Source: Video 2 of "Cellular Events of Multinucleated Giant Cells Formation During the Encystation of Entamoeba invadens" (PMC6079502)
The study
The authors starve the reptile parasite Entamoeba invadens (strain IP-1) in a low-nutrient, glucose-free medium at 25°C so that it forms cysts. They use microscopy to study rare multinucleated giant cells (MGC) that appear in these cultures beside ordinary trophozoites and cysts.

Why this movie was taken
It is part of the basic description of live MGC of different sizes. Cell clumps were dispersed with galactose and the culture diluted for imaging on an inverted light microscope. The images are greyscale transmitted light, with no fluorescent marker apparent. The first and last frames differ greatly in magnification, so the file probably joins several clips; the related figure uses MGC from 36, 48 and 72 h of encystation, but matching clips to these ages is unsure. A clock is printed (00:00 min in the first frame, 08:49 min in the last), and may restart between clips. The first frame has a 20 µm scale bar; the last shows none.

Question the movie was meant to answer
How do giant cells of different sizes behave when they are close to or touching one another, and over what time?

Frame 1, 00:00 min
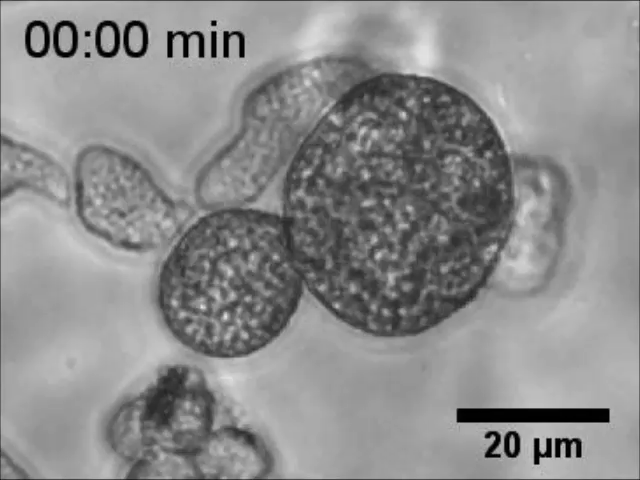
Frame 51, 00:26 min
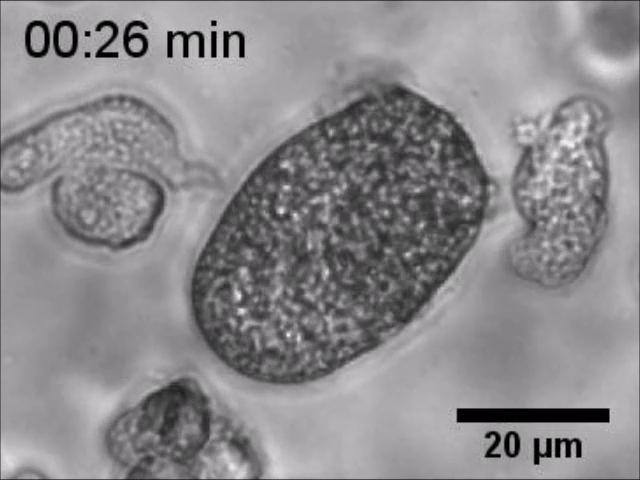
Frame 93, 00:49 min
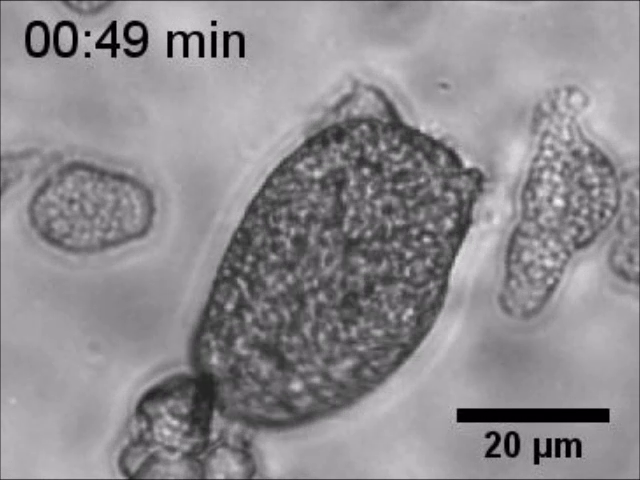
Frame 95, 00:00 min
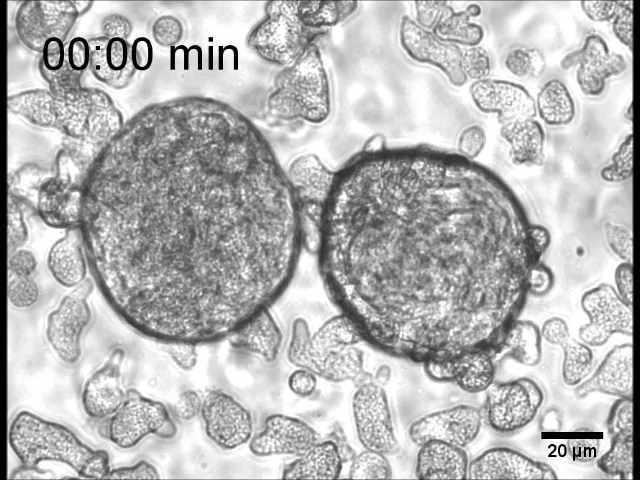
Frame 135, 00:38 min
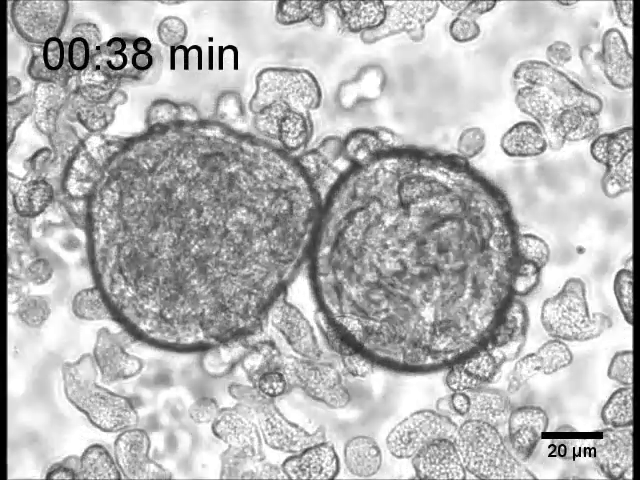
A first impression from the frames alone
Long, variable waiting followed by opening within seconds. Frames: contact lasts at least 23 s, just over 90 s, and more than 7 min 20 s before fusion. The visible opening takes about half a second, about a second, and two to four seconds. Inference: a rare local event, such as pore formation or removal of a barrier between the membranes, limits fusion, and mechanical relaxation then runs fast. The wait rises with giant size here, but there is one pair per size, the first contact of pair 1 was not filmed, and the clips may differ in encystation age.

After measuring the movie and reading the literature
Giant amoebae touch, wait, then fuse fast
In three filmed pairs of giant amoebae the cells look pressed together for between 23 seconds and more than seven minutes before they open into each other within about one to ten seconds, but the authors already report that older, larger giants take longer, and three pairs cannot show why.

The tests that would settle the mechanism cannot be run here: no dye reports the first pore, no contact was made at a known time, and there is one pair per size and age. None of five other movies opened contains a clear giant-giant fusion. What follows holds for three pairs in one movie.

Starved Entamoeba invadens cultures contain rare giant cells that grow by fusing. Movie S2 joins three fusions. The first reader proposed a long, variable wait in contact, then opening within seconds, with a rare local event setting the wait.

In 3 of 3 pairs, apparent contact does precede an abrupt opening. The file has two cuts, no repeated frames and running clocks. The smallest pair touches from the first frame and opens just after 00:23. The middle pair is separated by bright medium and a small cell until frame 111, closes at 112, and opens between 01:49 and 01:50. The largest pair closes its gap at roughly 0:43-0:52 and opens at 08:09. Apparent waits are at least 23 s, about 94 s and about 7 min 20 s.

Several measurements go against the first reading. Borders overlap in the smallest pair, so height may separate the cells. The middle pair closes during an image jump, and a strip reappears along part of its interface before fusion. Only the largest pair shows a steadily closed border. The opening times given for the first two pairs are one frame interval, so they are upper limits near one second. The largest pair opens more slowly than stated: the wall retreats from the upper edge over 4-6 s and a stump remains 10 s or more. Rounding then takes about 3 s in the smallest pair and about 30 s in the middle pair.

A slow stage before a fast one is therefore seen, but its cause is untested. It may be clearing of fluid or cells, close apposition, or the fusion reaction; a small early pore is not excluded. The rise in waits follows culture age exactly (36, 48, 72 h), and chance gives that order one time in six.

The authors already state that 24-36 h giants fuse at once, that 48-72 h giants take longer, and that giants after 96 h do not fuse. Figure 2A prints times for these same pairs. A later review says early giants are more fusion-competent. What remains is small: one 36 h pair, touching for at least 23 s, does not look instantaneous.

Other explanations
These three concern why waits rise across pairs, and cannot be separated with n = 3:
1. Culture age (the paper's account: 24-36 h fast, 48-72 h slower, none after 96 h). Clips are 36, 48 and 72 h, waits in the same order. Age and size are fully confounded. About 60%.
2. Size itself (broader contact, slower drainage). Same order, same confound. About 20%.
3. Chance: three exchangeable waits fall in rising order one time in six, and pair 1 is only a lower limit, so even the order is not secure. About 20%.
These concern whether the wait is real contact:
4. False contact, by overlap at different heights or a third cell between. For: overlapping borders in pair 1, strip in pair 2. Against: broad dark border for minutes in pair 3, though it too lacks a marker. Explains part of the wait: 50% in pairs 1 and 2, 25% in pair 3.
5. Early hidden pore with slow widening: no dye, not excluded, about 10%.
6. Editing artefact: no repeats, running clocks, below 5%.

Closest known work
Nearest: PMC6079502 (source, opened): same pairs, times printed, slower fusion in older, larger giants stated. Left as new: the explicit split of wait and opening in 3 pairs, and the mismatch between 'instantaneously' and the 36 h pair. PMC10543420 (review on Entamoeba giants, opened at search terms): early giants more fusion-competent, less fusion after 72 h, citing the source and Manna 2020 (not opened); no timing split. PMC7641356 (Cochliopodium, opened at search terms): fusing amoebae, no waiting times in the passages read. PMC9623537 (abstract only): separate barriers for initiation, opening and expansion in SNARE fusion; a general kinship, different system. PMC11445841 (abstract only): myxomycete contact responses, different organism.

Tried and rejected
Repeated or spliced frames: two cuts, no repeats. Interface kymographs: onset clear for pairs 2 and 3, none for pair 1; pair 2 trace is broken by image jumps and shows two borders before fusion, against steady contact. Threshold outline of pair 1: failed before frame 47 and from 63 on (neighbours merged), so no before/after control for solidity. Pair 3 wall metric: floor near 50 rows and scattered rows elsewhere, so only the trend is used. Size law: rejected, one pair per size and age. Common rule for where opening starts: edge start clear only in pair 3; pairs 1 and 2 too coarsely sampled. Giant-giant controls: none usable in Movies 1, 3, 4, 5, 10. Literature searches for fusion latency in amoebae found no matching measurement. Not run: dye transfer, timed contact, many pairs.

